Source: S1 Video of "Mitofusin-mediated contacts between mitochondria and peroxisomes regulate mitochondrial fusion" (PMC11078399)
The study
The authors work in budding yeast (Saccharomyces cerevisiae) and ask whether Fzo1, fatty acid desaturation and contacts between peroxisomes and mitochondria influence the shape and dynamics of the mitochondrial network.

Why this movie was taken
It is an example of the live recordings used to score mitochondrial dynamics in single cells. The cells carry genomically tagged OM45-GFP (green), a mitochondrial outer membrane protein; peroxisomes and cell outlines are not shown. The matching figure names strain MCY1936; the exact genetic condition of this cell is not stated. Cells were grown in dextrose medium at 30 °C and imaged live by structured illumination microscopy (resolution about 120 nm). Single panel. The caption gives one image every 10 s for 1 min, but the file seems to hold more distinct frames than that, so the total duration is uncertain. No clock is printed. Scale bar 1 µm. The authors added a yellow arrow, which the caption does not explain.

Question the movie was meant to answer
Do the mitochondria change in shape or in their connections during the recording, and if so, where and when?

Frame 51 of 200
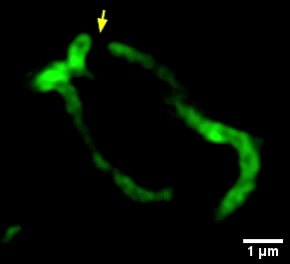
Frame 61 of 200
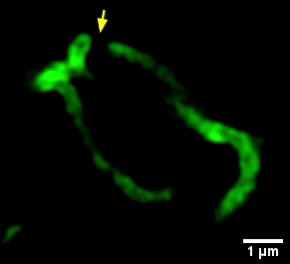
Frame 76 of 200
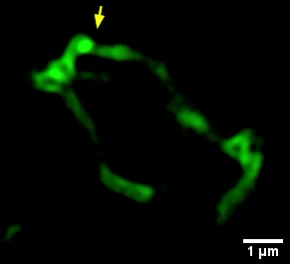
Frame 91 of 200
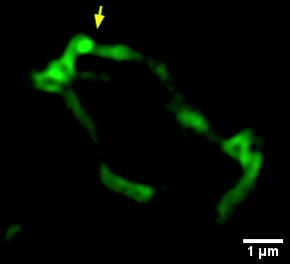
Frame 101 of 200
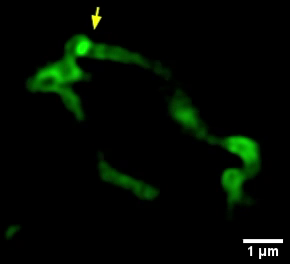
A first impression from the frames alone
A thick tubule necks, separates and ends as two facing hollow bulbs: the strongest division candidate, near but not at the arrow. Frames: this part is a thick continuous tubule at 51. It is a thin neck at 76 and 101. At 126 there is a gap between a tapered tail on the bead and a rounded hollow end. At 151-181 the tail has shortened and both facing ends are rounded and dark-centred, with only a trace between them. Inference: a neck, then a tail drawn back into a rounded end, is what membrane relaxing after a cut would look like. Local membrane draining into beads (pearling) without a cut would look similar, and the trace at 151 leaves a very thin tether possible. The earlier notes downgraded this site because the gap narrowed, but the change in both end shapes argues the other way. Dnm1 is the known division dynamin in yeast but is not imaged here.

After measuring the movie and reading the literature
Yeast mitochondrion thins to a neck, may divide
In one yeast cell, a piece of mitochondrion thins to a neck, shows a gap in one of six images and ends as two blunt facing ends with a faint trace between them, and the movie cannot tell whether it was cut.

What cannot be tested comes first: there are no z-planes, later images, matrix marker or Dnm1, so whether this mitochondrion was cut stays open. All that follows concerns one site in one cell, seen in six real images.

The first reader described a thick piece that thins, separates and ends as two facing hollow bulbs. Most of that is there. The weakest point falls from 110 and 139 in images 1 and 2 to 27 and 40 in images 3 and 4, then 2 in image 5, and is 21 in image 6. The second bulb is clearly hollow, the bead only slightly.

The separation is the weak part. A clear gap is seen in 1 of 6 images and measures 65-260 nm depending on threshold, against a resolution of about 120 nm. In image 6 a narrow trace runs from the bead to the bulb. It is not the bulbs' combined halo. I first read it as a persisting thread; a simulation shows that a tail ending 50-75 nm short of the bulb would look the same and fits its small dip better than an unbroken uniform thread. The trace therefore fits both readings.

Two things favour a continuous neck. The ends approach, while both separations in the authors' fission movie are wide: 333 nm at the arrow, with one image after it, and 576 then 754 nm at an unmarked tip. And the display hides dim tubules: the left strand of this cell is black at its weakest point in images 3 and 5, yet continuous in the Fig 7A panels that match them by eye. Fig 7A crops out the candidate site itself.

Three things favour a cut: the 30-fold fall in signal from image 4 to 5, the shortened tail with blunt ends, and the authors' own S6A fission, in which the parts stay close. Newly formed yeast tips take 15-60 s to resolve (PMC3654481). On the other side, constrictions can keep both membranes continuous (PMC11423663).

I put 48% on a continuous neck and 45% on a cut, in effect a tie, with the rest on refusion or artefact. Raw z-stacks and the later part of the 3-5 min recording would decide.

The paper does not mention this site. Necking and division of yeast mitochondria are known, including in its own Fig 7B, so this is an ordinary, unresolved division candidate of low interest.

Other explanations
1. Completed division, ends adjacent (about 45%). For: gap of image 5, shortened tail, blunt ends, tail model, S6A; yeast constrictions take 15-60 s to resolve into separated tips (PMC3654481). Against: ends approach, gap clear in 1 of 6 images only, display clipping.
2. Neck passing out of focus in image 5: a form of the continuous reading, within its 48%. For: trace in image 6; the left strand's gap widens and narrows between images. Against: both ends beside the gap are in focus.
3. Cut, then re-contact or refusion by image 6 (about 4%). For: order of gap then trace. Against: no content-mixing marker, 10 s steps.
4. Artefact of display or SIM reconstruction for the whole sequence (about 3%). Against: grey levels vary by under 1 between repeats and the thinning is large. Repeats test video compression only; a reconstruction side-lobe in the faint trace itself was not tested.

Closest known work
Nearest: PMC3654481 (opened in passages): in wild-type yeast, constrictions resolve into two separate tips in 15-60 s, and persist in gem1Δ. Same sequence; differs in using matrix and ERMES markers. What is left as new: nothing general, only one more unresolved site.
PMC11078399 (source, opened in passages and figures): Fig 7B and S2 Video, same marker and method, neck then two hollow rings; differs in a wide gap.
PMC12215465 (opened in passages): Dnm1-mediated stable constrictions that do not separate, in respiration; about 0.28 fission events per cell in 3 min. Differs: dextrose here, one neck.
PMC11423663 (opened in passages): atg44Δ constrictions keep outer and inner membranes continuous in a very confined space.
PMC10998583 (opened in passages): thin tubules that disconnect or retract, in mammalian cells.
PMC13627768 (opened in passages): review; morphology alone cannot separate pearling from fission.

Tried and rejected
Overlap of the two bulbs' halos as the source of the trace: rejected. My earlier reading that the trace is a thread that persists: withdrawn as proof, because a tail ending 50-75 nm short also fits. Bleaching as the cause of the gap: rejected. Ends springing apart after a cut: not seen. My earlier statement that both S2 gaps stay dark: narrowed, since the arrow site has only one image after separation. A black gap as the test for a cut: rejected. That control rests on another strand of the cell and on matching by eye. Some S2 path traces in a check (arrow image 2; tip images 2 and 4) landed on an endpoint and are not used. One search for linked fusion and fission gave nothing closer.

